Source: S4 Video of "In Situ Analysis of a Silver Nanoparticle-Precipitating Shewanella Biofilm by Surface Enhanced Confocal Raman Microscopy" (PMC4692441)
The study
The authors place Shewanella oneidensis MR-1, a bacterium that can pass respiratory electrons to solids outside the cell, in minimal medium with lactate on a glass slide carrying a painted, cured patch of Ag/AgCl ink. A coverslip sealed with silicone grease makes a thin oxygen-free chamber (25–40 µm of liquid). They follow what develops at the patch over weeks by light microscopy, electron microscopy and Raman mapping.

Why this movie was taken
It is the last of four bright-field videos of the system, taken 1, 6, 9 and 35 days after sealing; this one is day 35. Single panel, 20× objective, no stain or fluorescent marker; contrast is ordinary transmitted light. The paper's day-35 bright-field image has the Ag/AgCl patch on the left; the darker, plain area at left here is probably the patch, but it is not labelled. 15 frames; frame interval and scale bar are not given.

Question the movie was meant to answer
At this late time, what can be seen of the bacteria in bright field near the patch, how are they arranged, and do they move?

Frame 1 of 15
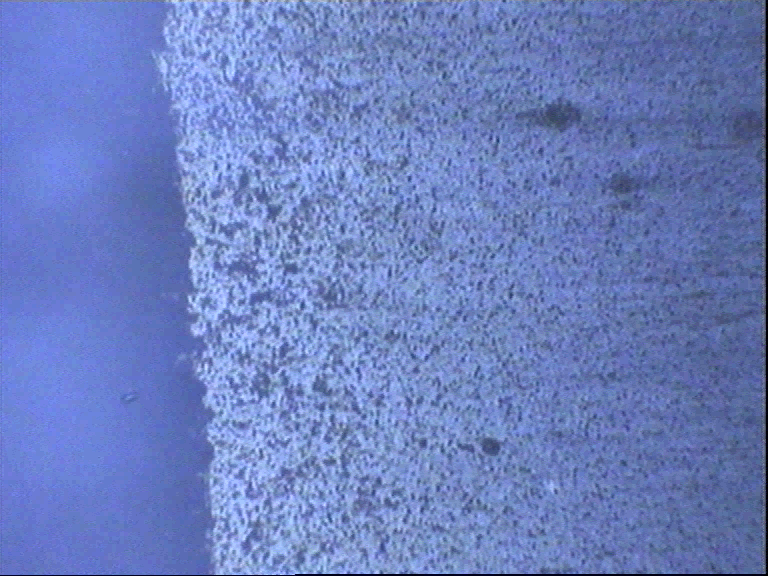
Shewanella oneidensis lives here by oxidising lactate, largely to acetate, and must pass the electrons to something other than oxygen. In other work, electrons leave the inner membrane through CymA and cross the outer membrane through the MtrCAB cytochromes, with secreted flavins helping to carry them to solids. In this sealed chamber, the Ag/AgCl patch could serve as that acceptor, and silver ions dissolving from it could be reduced at the cells themselves, though they are also toxic. Bare cells give almost no contrast in bright field: the authors' day-1 video shows none, and they say the cells became visible by day 6 when they began to precipitate silver nanoparticles. What is seen here is therefore probably silver-bearing cells.

The bacteria now appear to form a crowded population extending to a sharp, slightly ragged border with the plain area, probably the patch. Near the border the population looks coarse, with clusters and gaps; farther away it becomes finer and more even. Many grains are short and elongated, as expected of rods, but at 20× I cannot separate every cell from small groups or free mineral. The few larger dark bodies were already beside this border in the day-6 video, so they are probably ink or debris rather than late aggregates. Beside the border, grains darken roughly 40% of the area here against about 8% on day 6, so the visible population has become much denser, by growth, accumulation or silvering of more cells. One still frame shows neither movement, viability nor electron transfer.

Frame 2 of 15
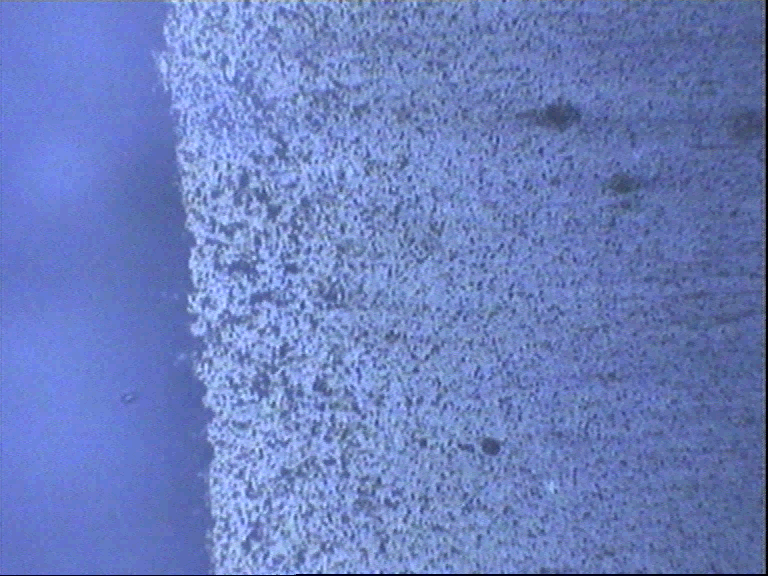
The population held its arrangement over this interval. The clusters, the gaps between them and the ragged margin beside the probable patch keep the same outlines, the larger dark bodies stay in place, and most clear grains reappear where they were, in the fine zone as well as the coarse one. The one clear exception is a rod-like grain beside a small cluster, where the coarse zone gives way to the fine: it shifts by about half its width while its neighbours do not. I cannot follow any cell swimming through the crowd or crossing into the plain area.

If the frames are far enough apart, this stillness means more than a stopped flagellum, because free cells in liquid would still drift and jiggle by Brownian motion. Most of the visible grains are therefore probably held to the glass, to each other or in a secreted matrix, as in a biofilm. Dead cells or settled mineral would look equally still, so immobility does not tell us whether respiration continues. With the frame interval unknown, one pair of frames cannot exclude slow or very small movements.

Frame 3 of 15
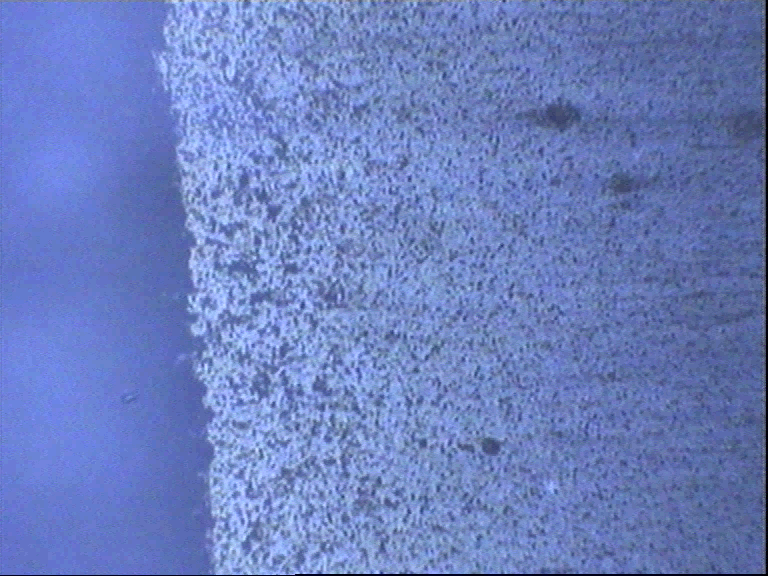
The population keeps its arrangement for a second interval. The clusters beside the probable patch, the ragged margin and the larger dark bodies all stay in place, with no stream of cells toward the patch and no spread into the plain area. The fine grains hold too: in the middle and far zones about nineteen in twenty of the clearer ones reappear in the same place. Anchoring therefore extends beyond the clusters, probably by adhesion or matrix, though settled mineral would hold just as still.

A tiny minority does move. At the inner edge of the coarse zone, the free end of a rod in a curved cluster swings aside by about its own width, while the rest of the cluster stays. Such a rod is probably tethered at one end and loose at the other. Brownian rocking could swing it, and so could a pilus or flagellum pulling or turning the cell; a single swing cannot separate passive from active motion. No swimming track is visible.

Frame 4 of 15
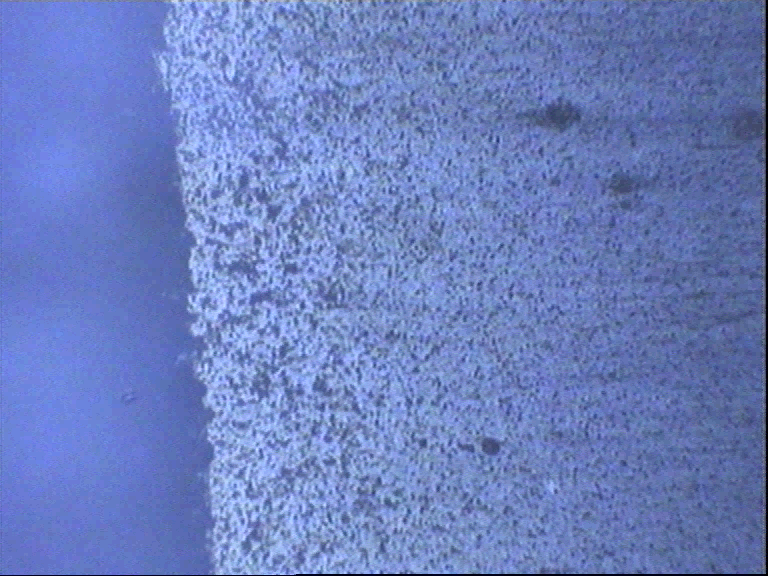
The population again stays put, with the same grains in the same places from the border out to the far zone. At least most of them are therefore probably held to the glass or in matrix.

Against this still background a single small grain, about as big as its neighbours, now stands alone in a clear gap of the far zone. In the preceding frames it seems to have sat fainter at the end of a short chain of grains, so it has left its place by about one grain width per interval. It is probably a loose or loosely tethered cell, though a silver particle could drift in the same way. The swung rod in the curved cluster keeps its new position, and the loose rod at the edge of the coarse zone shifts again.

Many grains seem to lean the same way, roughly along the patch border. The same lean, at the same angle, appears in the day-6 and day-9 videos, although the slide was turned between day 9 and day 35, so it comes largely from the camera and does not show that the cells are aligned. No cell can be followed swimming.

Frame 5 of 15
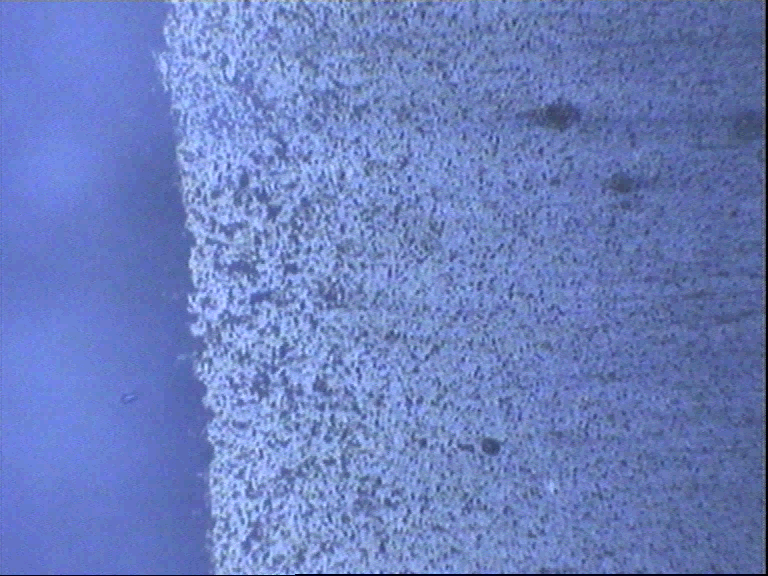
The population stays anchored and shows no net rearrangement. The clusters near the probable patch keep their outlines, and farther out a pair of neighbouring rods or grains and a short V-shaped row reappear in place, supporting attachment outside the clusters too.

The few movers continue. The rod end in the curved cluster swings back to where it started, and the wandering grain in the far-zone gap moves on by a little less than its own width. A swing that reverses without the cell travelling fits a rod held at one end better than a cell crawling over the glass.

The stable grains cannot exclude a swimming minority. In other work, Shewanella oneidensis swims at roughly 10–25 micrometres per second near minerals (PMC5789149), so a swimmer could move many cell lengths between widely spaced frames and leave only an unmatched grain. No such cell can be identified here. Nor does the lack of visible growth mean that metabolism has stopped: after 35 days, scarce lactate or electron acceptor could make division very slow, and even healthy cells would probably change little during a short recording.

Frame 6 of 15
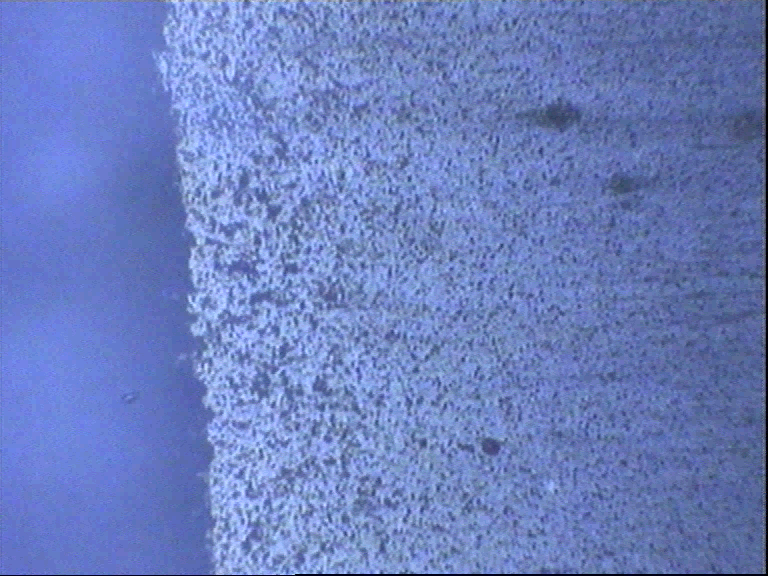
The population again shows no net movement. Close to the probable patch the dark clusters keep their outlines, and farther out the pair of neighbouring grains and the short V-shaped row are still in place. Their persistence makes lasting attachment more likely than chance matches. The fainter grains between them vary no more than image noise, so the great majority are not jiggling detectably. The wandering grain in the far-zone gap moves only about half its width this time, and the rod end in the curved cluster shifts slightly.

The coarse-to-fine pattern away from the border also holds, so it was laid down before this recording rather than forming now; the day-6 and day-9 videos already show grains crowded toward the same border. Cells could have grown or clumped most where the acceptor was closest, with flavins perhaps extending electron transfer a little beyond direct contact. Silver ions from the ink would also be most concentrated there, so cells nearest the patch could have gathered the most silver or been bound together by it. Bright field cannot separate these explanations.

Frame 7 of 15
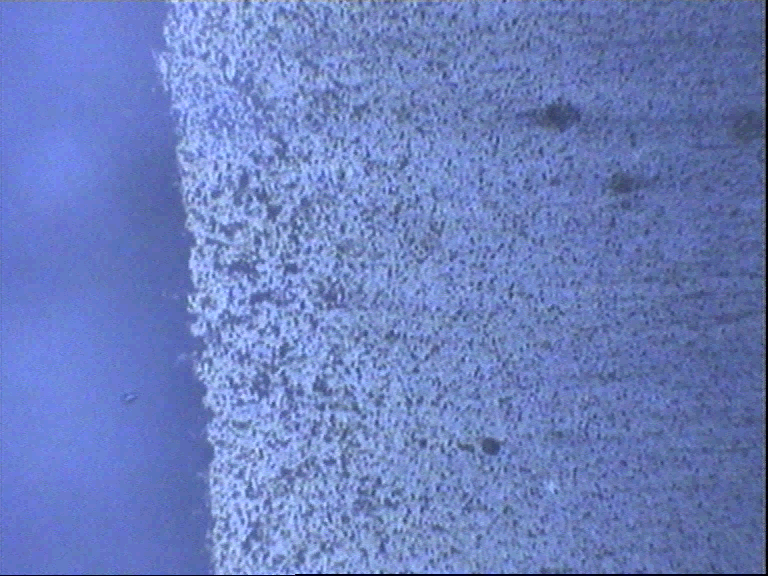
The population stays anchored through this interval, with no cell or group seen leaving. Attachment also holds between the coarse and fine zones: a small dark cluster, a lone dark grain, and the round body with its short neighbour keep their positions and spacing, as do nearly all the fine grains. The exceptions stay local. The wandering grain moves about one grain width across its gap, and the loose rod beside the small cluster turns to lie in a new direction without going anywhere.

The lack of visible shedding is informative. In other work, *Shewanella oneidensis* biofilms grown with oxygen release cells within minutes when oxygen suddenly falls, as the second messenger cyclic di-GMP drops and the matrix loosens. After 35 days sealed, any such response is probably long past, leaving cells retained by pili, matrix or extracellular DNA. Starvation could even favour this, since carbon starvation switches on the mxd genes needed for three-dimensional biofilm in this species (PMC3691769). A usable acceptor at the patch might also favour staying, but dead cells or silver-bound aggregates would remain in place too.

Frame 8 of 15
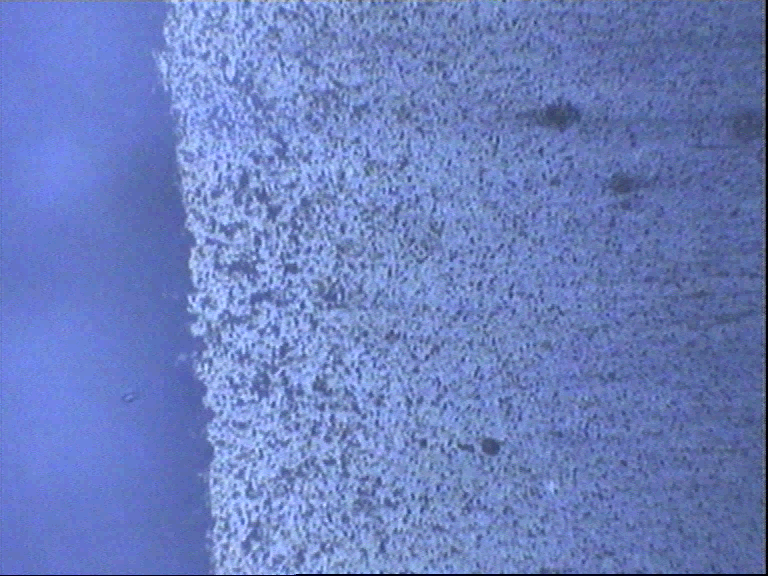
The population stays anchored, and in the middle zone even small groups of fine grains match: a short zigzag row, several close pairs and a loose ring-like group keep their places and spacing, as does the round body with its neighbours. Holding at this scale is hard to explain by chance, so attachment extends to most of the fine population. A few rods are still held only loosely: the end in the curved cluster swings aside again, to about where it swung earlier in the recording, and the loose rod by the small cluster tips to the other side. Returning to the same few positions suggests a rod pivoting on a fixed point. I cannot follow a swimmer.

Many grains are sharp together while a few smudges stay blurred, which suggests that the visible cells form a thin layer on one surface rather than filling the 25–40 µm depth. Such cells, if stuck well away from the patch, could not touch it. Any respiration there would need diffusing flavins, relay through neighbouring cells, or silver ions that diffuse out and are reduced on the cells, which would also make them dark. Otherwise they may be starved or dead, and these frames cannot tell which.

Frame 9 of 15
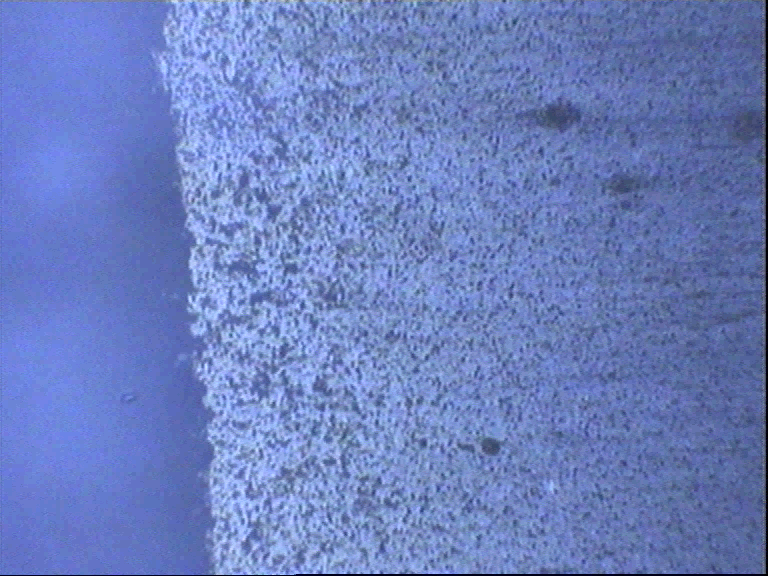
The population stays anchored, and the fine groups matched last time hold again: the ring-like group, the zigzag row, and the round body with its short neighbour keep their places and spacing. The few loose grains are unusually active in this interval. The wandering grain in the far-zone gap jumps about two grain widths, its largest step so far, the rod end in the curved cluster swings back, and another rod-like grain nearer the border swings to a new angle. I cannot follow any swimmer.

The wandering grain adds a constraint. A free, non-swimming rod about a micrometre wide would be expected to diffuse roughly its own width within a few seconds and to turn as it went. Since one grain of ordinary size has been roaming its gap while those around it kept their spacing, the frames are not too close together for loose objects to scatter, and the still neighbours are held. Nor do the cells show a shared drift, so no visible flow is testing their grip, and the strength of the attachment remains unknown.

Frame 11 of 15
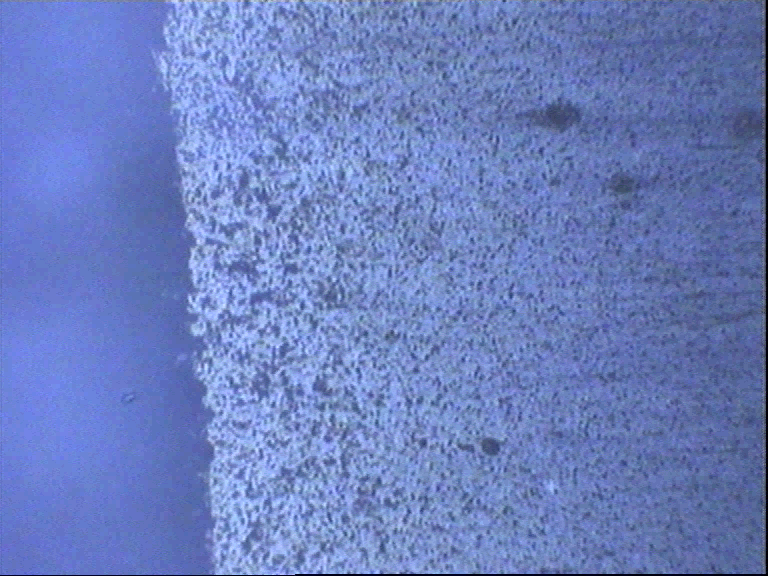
The population stays anchored with no net movement. In the middle zone, the short V-shaped row, the small dark cluster near it and the round body with its neighbour all keep their places and spacing, and the ragged margin beside the probable patch is unchanged. The few loose grains keep moving in place: the wandering grain crosses its gap by two to three grain widths, the rod end in the curved cluster swings aside again, and the rod nearer the border stays at its new angle.

In other work, *Shewanella oneidensis* cells that touch a usable mineral or electrode swim faster and reverse more often, a response called electrokinesis (PMC5789149), which is thought to depend on electron transfer raising the membrane energy that drives the flagellum. No darting cells can be followed near the border here. Most cells may be attached, or too short of lactate or acceptor to power swimming, or damaged by silver. A fast swimmer could also be missed between frames, so the absence of visible tracks does not show that electron transfer has stopped.

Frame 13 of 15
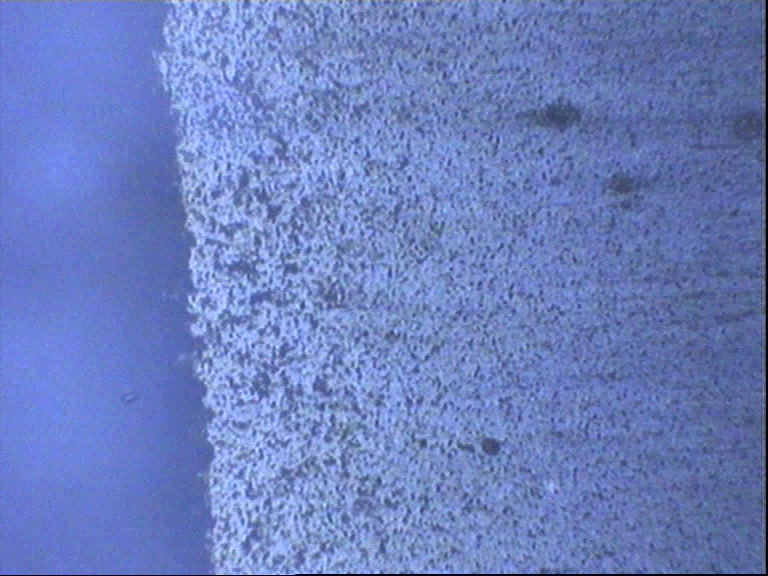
The population stays anchored through two more frame intervals, with no cell seen swimming, leaving or joining. In the middle zone, the small dark clusters and the round body with its short neighbour hold their positions. The handful of loose grains still shift without travelling: the rod end in the curved cluster swings back, the rod nearer the border holds its altered angle, and the wandering grain moves about one grain width inside its gap.

The plain area also keeps its near absence of grains, apart from one small oval body that has not moved. If this is the patch, that looks odd for cells that need it as an electron acceptor, because direct contact through MtrCAB would favour settling on it. Silver ions may keep cells off the ink, or cells may cover a patch surface that lies out of focus or hides them in transmitted light. The sharp border therefore shows where cells or particles can be seen, not necessarily where the living population ends.

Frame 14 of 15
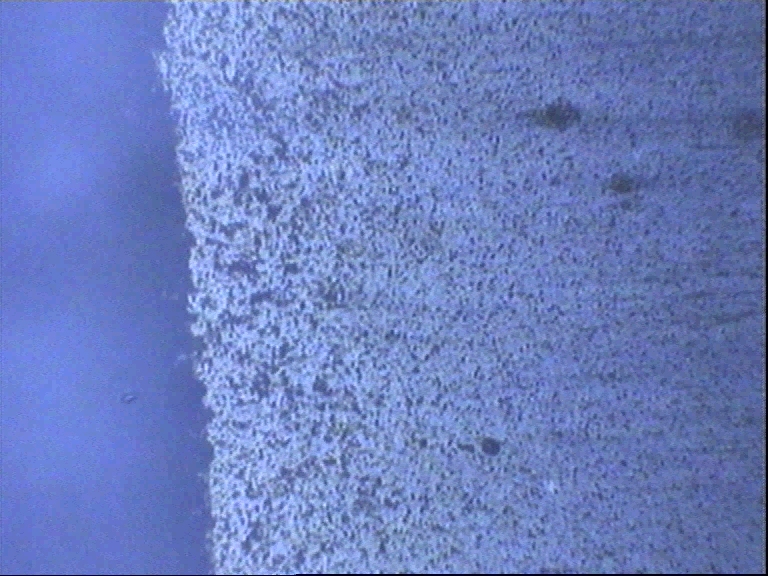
The population stays anchored over this interval, with no swimmer, loss or new cluster that I can identify. In the middle zone, a slanted rod-like grain, the small dark clusters and the round body with its short neighbour keep their places and spacing, and the oval body in the plain area also stays put. Of the loose few, the rod nearer the border now swings back to its original angle after several frames away, and the wandering grain moves about one grain width. The swung rod kept its place in the crowd, so it too is probably tethered.

A quiet, attached population would fit a tight energy budget. In other work, *Shewanella oneidensis* without oxygen makes most of its ATP by substrate-level phosphorylation as lactate becomes acetate (PMC5371395), but this still needs an acceptor to take the electrons. If usable silver chloride or lactate is nearly exhausted by day 35, cells would probably have little energy for division or swimming. However, firmly attached cells could still respire without moving, and dead cells would look the same. Equally, a rod rocking on a tether may be driven only by heat, so neither stillness nor this slight motion shows which state the cells are in.

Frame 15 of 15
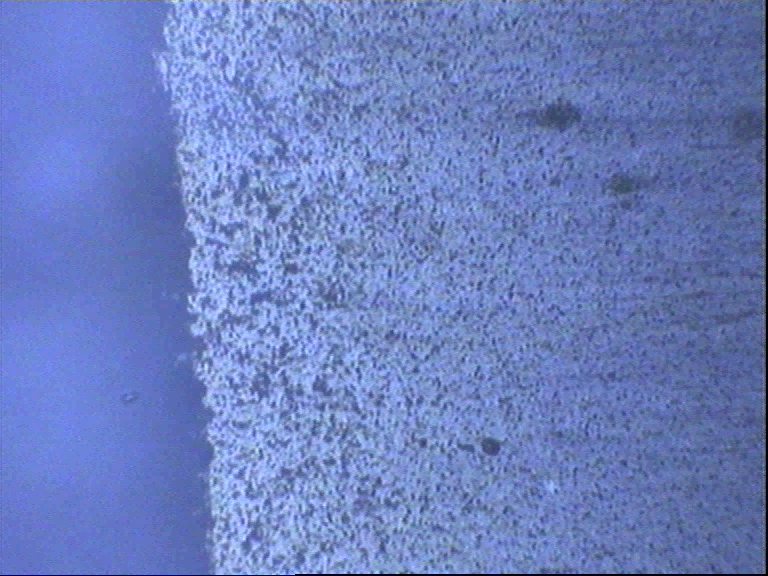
The population ends the recording as it began, anchored and without net movement. In the middle zone, the round body, its short neighbour and the small dark clusters keep their spacing, and the clusters nearer the border are as dark as before, so cells have not visibly detached. The wandering grain, now faint, is still inside its gap and close to where it started, so even the loosest grain has gone nowhere overall.

Far from the probable patch, faint streaks run roughly across the border direction, and some larger dark bodies have tails along the same line. The same streaks lie there in the day-6 and day-9 videos and turned with the slide, so they are real marks, present before the crowd formed. They may be scratches, or smears or flow marks from when the chamber was made.

The movie therefore supports a dense, border-graded population, mostly attached by day 35, with a handful of loosely held grains and no identifiable swimmers. It cannot separate live cells from dead cells or silver particles, or exclude swimmers missed between frames. Reviving cells with fresh lactate and an acceptor, or staining for viability, would test whether this stillness is dormancy or death.

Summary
*Shewanella oneidensis* gains energy by oxidising lactate. In other work, it passes the electrons through CymA and the MtrCAB cytochromes, helped by flavins, to solids outside the cell. Here silver chloride in the patch, or silver ions dissolving from it, could accept them, though silver may also harm cells. The authors say cells became visible by day 6 as they precipitated silver nanoparticles, so the grains are probably silver-bearing cells. By day 35 they cover the field up to a sharp, ragged border with the probable patch, clustered near it and finer farther away. From frame 1 to 15 (real duration unknown) this arrangement does not change: most clear grains, coarse and fine, keep their places. A handful do not. At least three rods swing or turn in place, and one grain roams a small gap over about five times its width. Because that grain moves while its neighbours stay, the rest are probably held to the glass or in matrix. I see no growth, shedding, spread into the plain area or swimming track. In the authors' day-6 and day-9 videos of the same border many cells shift, which they call twitching; by day 35 this has almost ceased. Exhausted lactate or acceptor, silver damage or firm attachment could each explain it, and the movie shows neither electron transfer nor viability.

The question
The movie answers most of it. The arrangement is clear in every frame: a crowded layer ends abruptly at the probable patch, coarse beside it and fine beyond. The grains' size and shape fit bacteria, but at 20× without stain I cannot separate every single cell from small groups, silver or mineral particles. On movement, the population is still: the first and last frames match as closely as neighbouring ones. The area that flickers with moving grains is about 0.1% of the field, against about 2% on day 6 and 7% on day 9, assuming similar frame intervals. The few movers pivot or wander locally; Brownian motion or weak pilus or flagellar activity could drive them. Swimmers missed between frames cannot be excluded.

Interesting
1. The visible population has filled in beside the same border: grains darken roughly 8% of the area near it on day 6, 33% on day 9 and 40% on day 35, always most near the border. Cells may have grown or clumped where acceptor or flavins were richest, or gathered more silver there. The pattern is clear; its cause is uncertain. Viability staining and silver mapping by electron microscopy with X-ray analysis, compared with a cell-free patch and a mutant lacking MtrC and OmcA, would test this.

2. At least three rods, at the edge of the coarse zone or nearer the border, swing between a few positions without travelling, and one grain far from it wanders. Confidence that they move is high; that they are living cells is low. Filming at a known, faster rate, then poisoning the cells or adding lactate and fumarate, would show whether the motion is active or thermal, and whether the still majority are starved but revivable.

3. Many grains look sharp together, suggesting a thin layer on one surface rather than cells filling the liquid. Confidence is moderate. A focus series would locate the layer, and gentle flow would test attachment. The faint streaks far from the patch are not part of this growth: they were already there on day 6 and turned with the slide, so they are marks on or in the chamber.

